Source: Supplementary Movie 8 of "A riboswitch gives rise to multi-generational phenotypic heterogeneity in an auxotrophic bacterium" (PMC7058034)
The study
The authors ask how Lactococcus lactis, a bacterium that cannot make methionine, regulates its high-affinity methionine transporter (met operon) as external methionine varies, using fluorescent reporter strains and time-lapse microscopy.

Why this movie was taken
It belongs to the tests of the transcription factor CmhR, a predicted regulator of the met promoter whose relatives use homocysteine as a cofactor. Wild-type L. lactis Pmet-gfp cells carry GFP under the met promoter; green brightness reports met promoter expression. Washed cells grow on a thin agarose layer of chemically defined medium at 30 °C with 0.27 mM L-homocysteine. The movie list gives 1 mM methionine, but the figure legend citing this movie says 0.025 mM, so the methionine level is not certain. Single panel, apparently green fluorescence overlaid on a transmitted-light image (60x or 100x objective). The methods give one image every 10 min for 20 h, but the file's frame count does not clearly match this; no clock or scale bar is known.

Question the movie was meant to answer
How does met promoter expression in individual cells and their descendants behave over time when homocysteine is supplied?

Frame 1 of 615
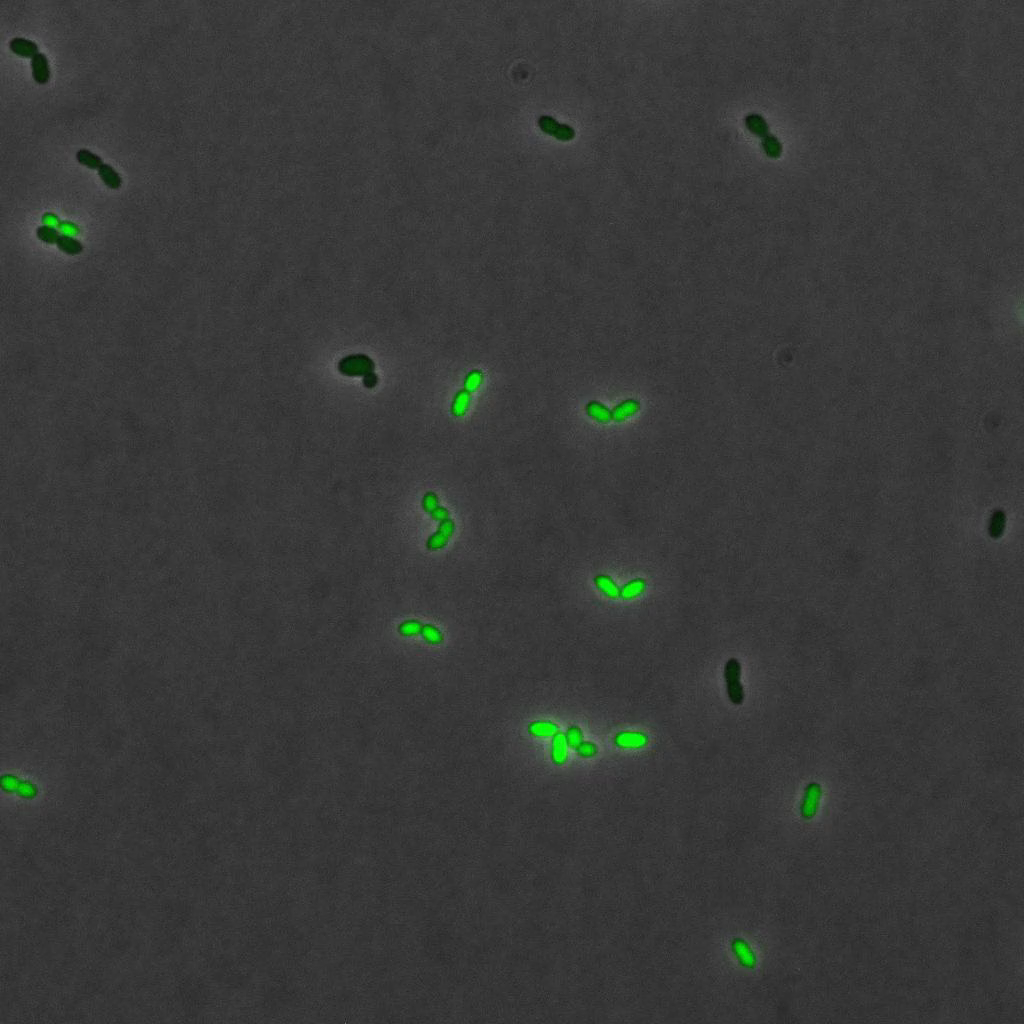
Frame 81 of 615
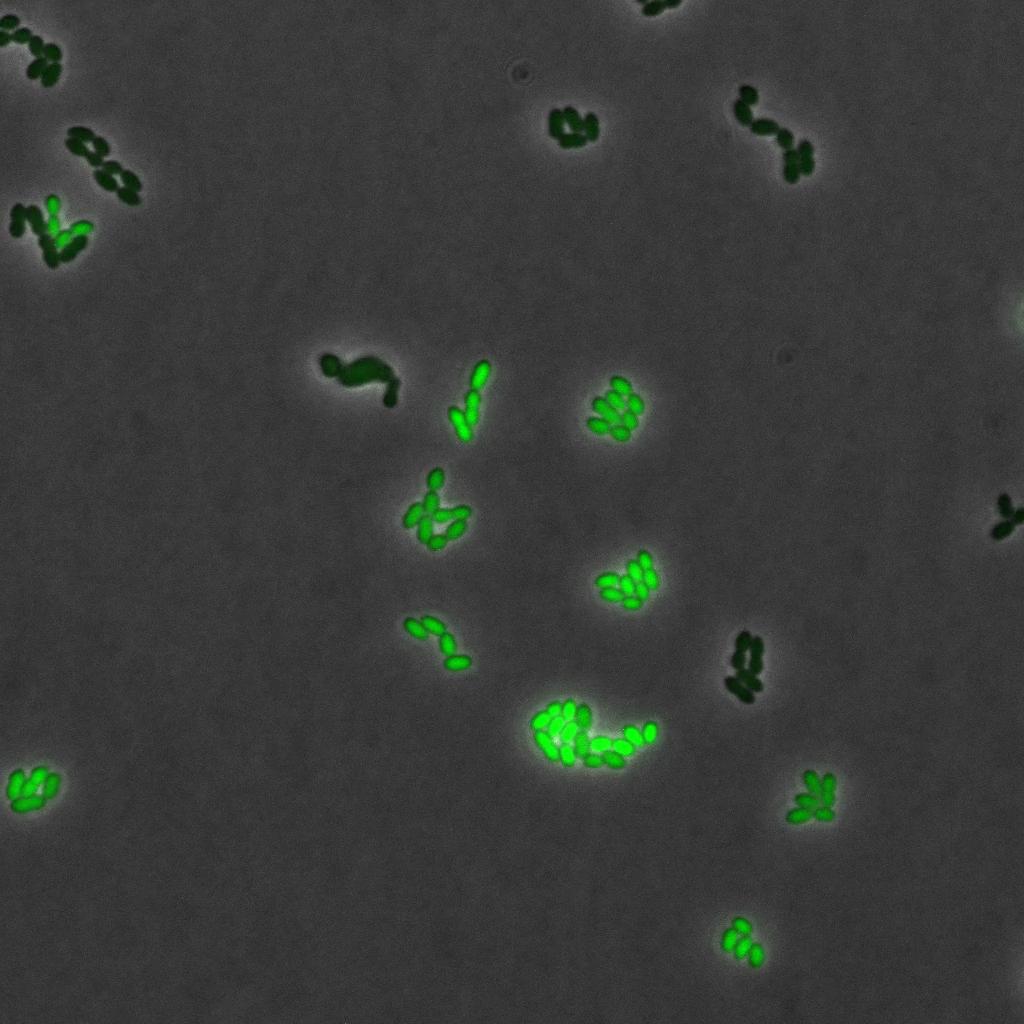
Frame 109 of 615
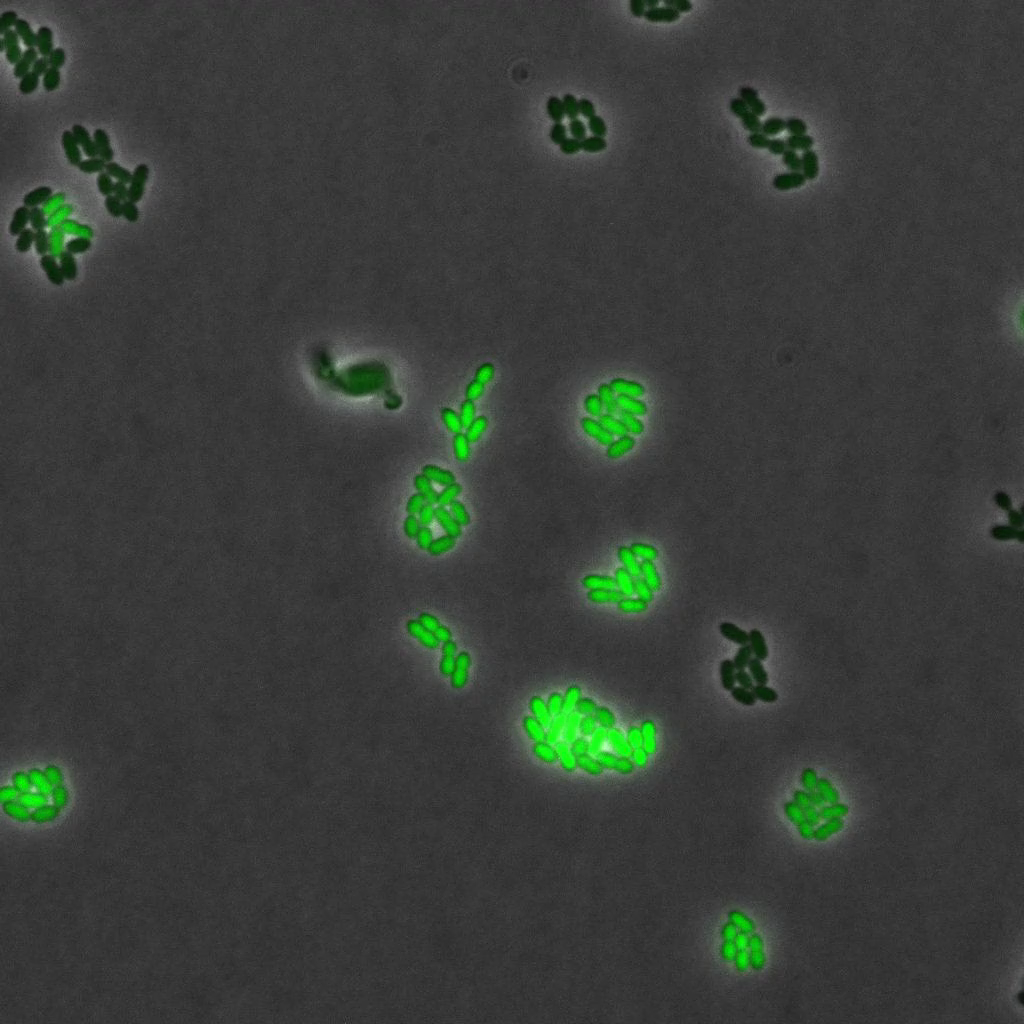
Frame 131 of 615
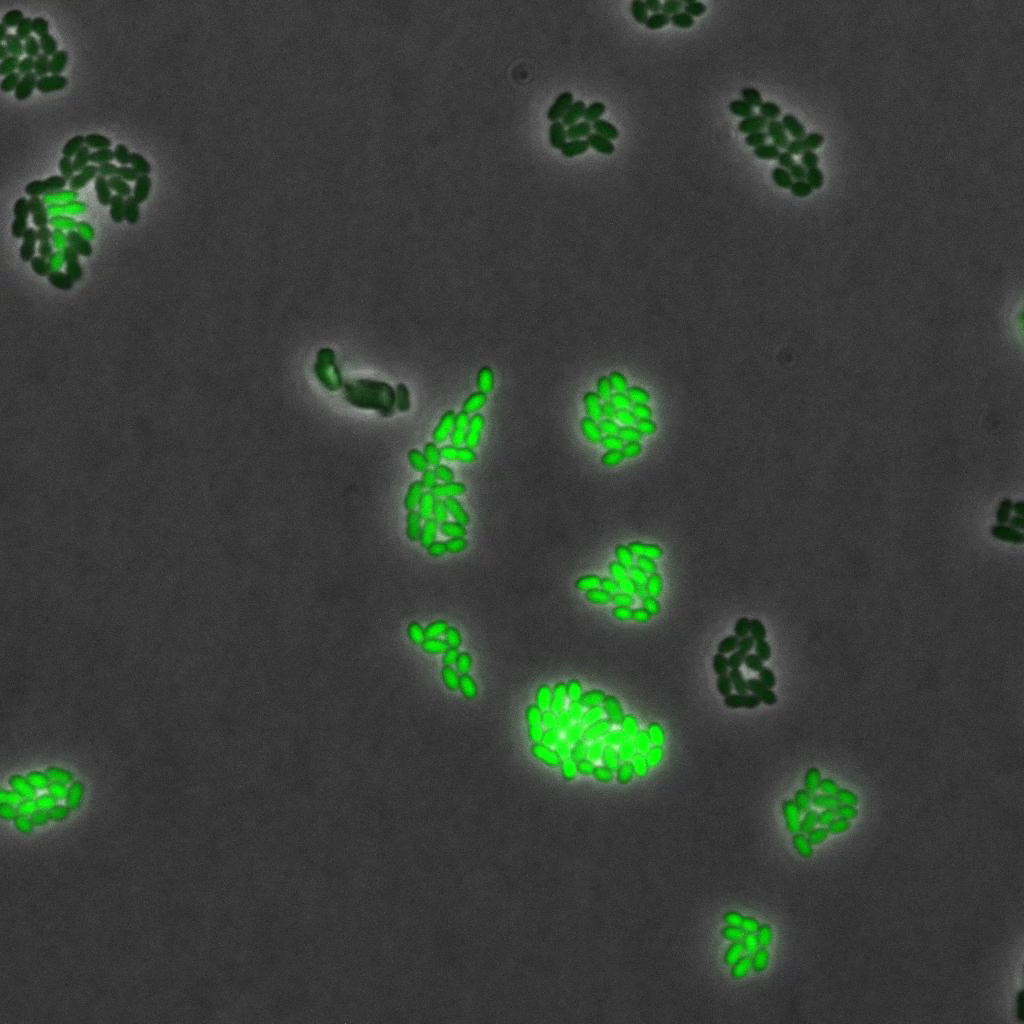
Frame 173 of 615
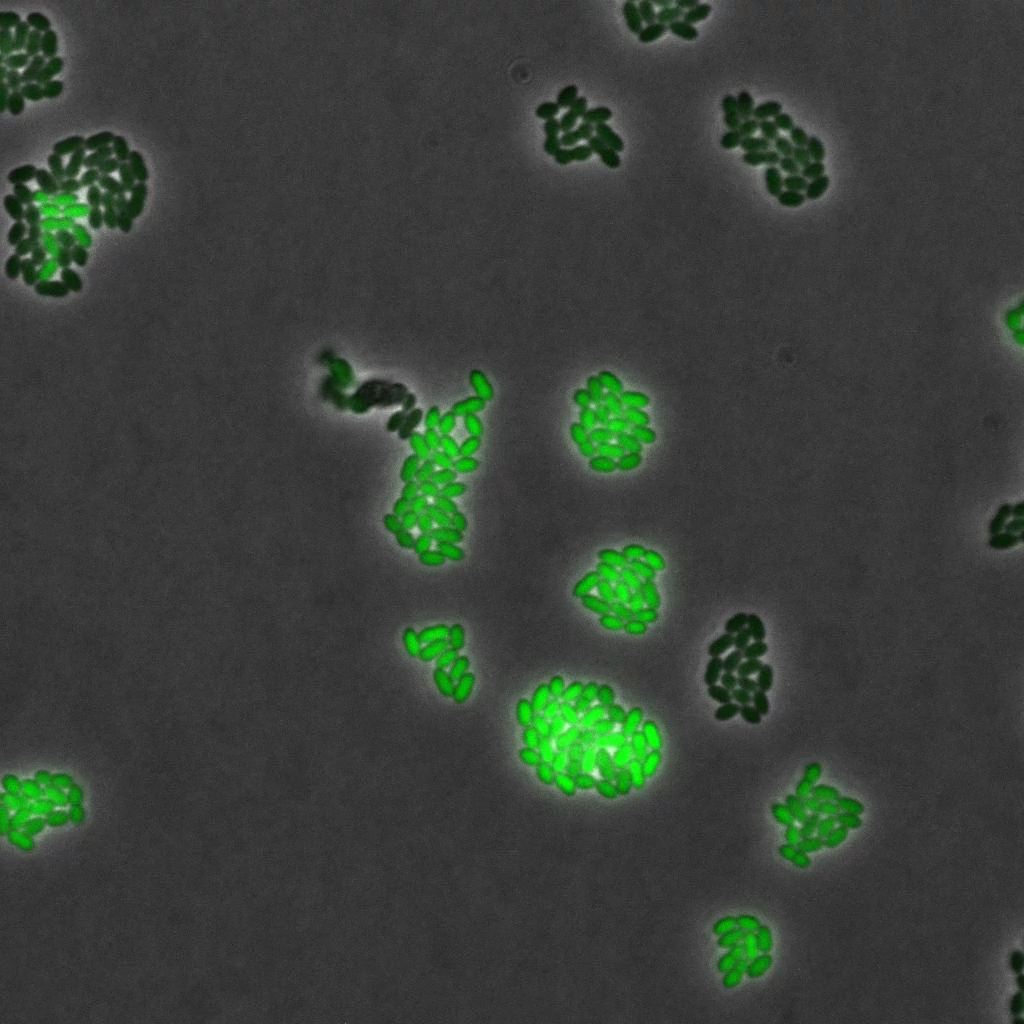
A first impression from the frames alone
Bright and dark Pmet states are both inherited through about three divisions, with no normal lineage visibly switching despite added homocysteine. Seen: the bright and dark cells touching at frame 1 leave bright and dark descendants that stay distinct while packed together. Isolated dark colonies multiply without lighting up, and bright colonies keep their signal although growth should dilute it several-fold. Established: GFP is usually stable and diluted by growth, so a held level implies continued synthesis. Inference: a slow-switching or genetic cell state sets expression, and homocysteine is not sufficient to turn on silent cells over these generations. The movie cannot show whether homocysteine sustains the bright cells. Expression heterogeneity may be part of the authors' own result, so this may not be new.

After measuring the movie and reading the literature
Bright and dark bacterial families breed true
In this movie, families of bacteria that start with a methionine-uptake gene reporter bright or dim kept that state for two to three doublings with homocysteine added (13 of 13 single-state regions, plus one mixed cluster), which is what the source paper itself reports.

What cannot be tested comes first: there is no matched field without homocysteine, no raw fluorescence and no sequence of these cells, so the movie shows inheritance of brightness but neither its cause nor what homocysteine does.

Lactococcus lactis cells carrying a met-promoter GFP reporter start here as two classes, bright and dark. Across 19 sampled times up to frame 145, all 8 bright regions stayed bright and all 5 dark regions stayed dark. In the single mixed cluster, two bright cells touching two dark ones became about eight or nine bright cells among dark relatives by frame 141, still distinct. Automatic segmentation undercounts those bright cells, but finds a gap between the classes, with one intermediate object at frame 149. One abnormal, swelling dark lineage was left out.

Colonies grew 4.3-8.2-fold in area while total signal rose 4-9-fold, so old GFP was not merely being diluted. The level was not flat: cores dipped by 11-37% and then largely recovered, and every colony faded once growth stopped. Dark colonies also gained signal, so 'weakly on' fits better than 'silent', unless it is autofluorescence.

The inheritance repeats in three distinct other recordings: Movies 1, 7 and the identical pair 2/4. Movie 4 shows the missing event, a green patch arising in a dark colony. A switch would be recognisable here, but so few families over two to three doublings cannot bound its rate.

The source paper already makes the finding. Figure 1d shows families breeding true; the text gives inheritance for tens of generations, switching in under 3% of colonies, and sequencing without mutations. It states that homocysteine raises expression yet leaves heterogeneity 'practically unchanged', and that riboswitch mutants lose it. Supplementary Fig. 14b is a still from this movie.

The observation therefore stands. Of the interpretation, slow switching is supported by the paper, the genetic option is opposed by its sequencing, and 'homocysteine is not sufficient' is compatible but barely tested. Homocysteine may help sustain the bright cells, since the paper finds no bright class at 1 mM methionine without it, although the methionine level of this movie is disputed.

A possible extra, graded memory within the bright class, did not survive controls: 0.77 became 0.69 (p = 0.13) with position and 0.36 (p = 0.55) without the two most saturated colonies. I score the finding as real, ordinary and already published.

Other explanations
(1) Old stable GFP merely diluted: about 2%. Predicts a 4-8-fold fall; cores ended at x0.85-0.99 in bright regions. The early dip allows a brief shortfall of synthesis or bleaching.
(2) Mutation or broken reporter in dark cells: about 5%. Not excluded by the movie; opposed by sequencing of other colonies in the paper and by the Movie 4 switch.
(3) Display, focus or splice artefact: about 2%. Constant background, touching cells differ.
(4) Local surroundings set brightness: about 3%. Opposed by only one mixed cluster here, plus mixed clusters seen in Movies 1 and 7.
(5) The dark signal is autofluorescence, so dark cells are truly silent: open. No reporter-free strain is filmed. The paper calls GFP- cells weakly expressing.

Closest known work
PMC7058034 (opened; source): nearest. Same strain, same movie, same conclusion. Left over: colony traces and counts for this movie, which add detail, not a new finding. PMC2796861 (opened at matching passages): LysR-type BexR in Pseudomonas gives bistable, epigenetically stable expression with rare switching; differs in organism and in using positive feedback. PMC7375092 (opened at matching passages): L. lactis sulfur amino acid biosensors by overlapping authors; only a citation of the source matched. PMC12456302 (title and abstract opening only): Microcolony-seq uses inherited states within microcolonies.

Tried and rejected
Dilution of old GFP. Splices and scaling. Graded memory: fails controls. My a check control for this movie used a wrong centre for one colony and too generous degrees of freedom; a check replaces it and is less favourable. Movie 3 as an absolute-brightness control: scaling unknown, so qualitative only. Swelling dark lineage excluded. Two searches on inherited expression memory gave mostly unrelated work.

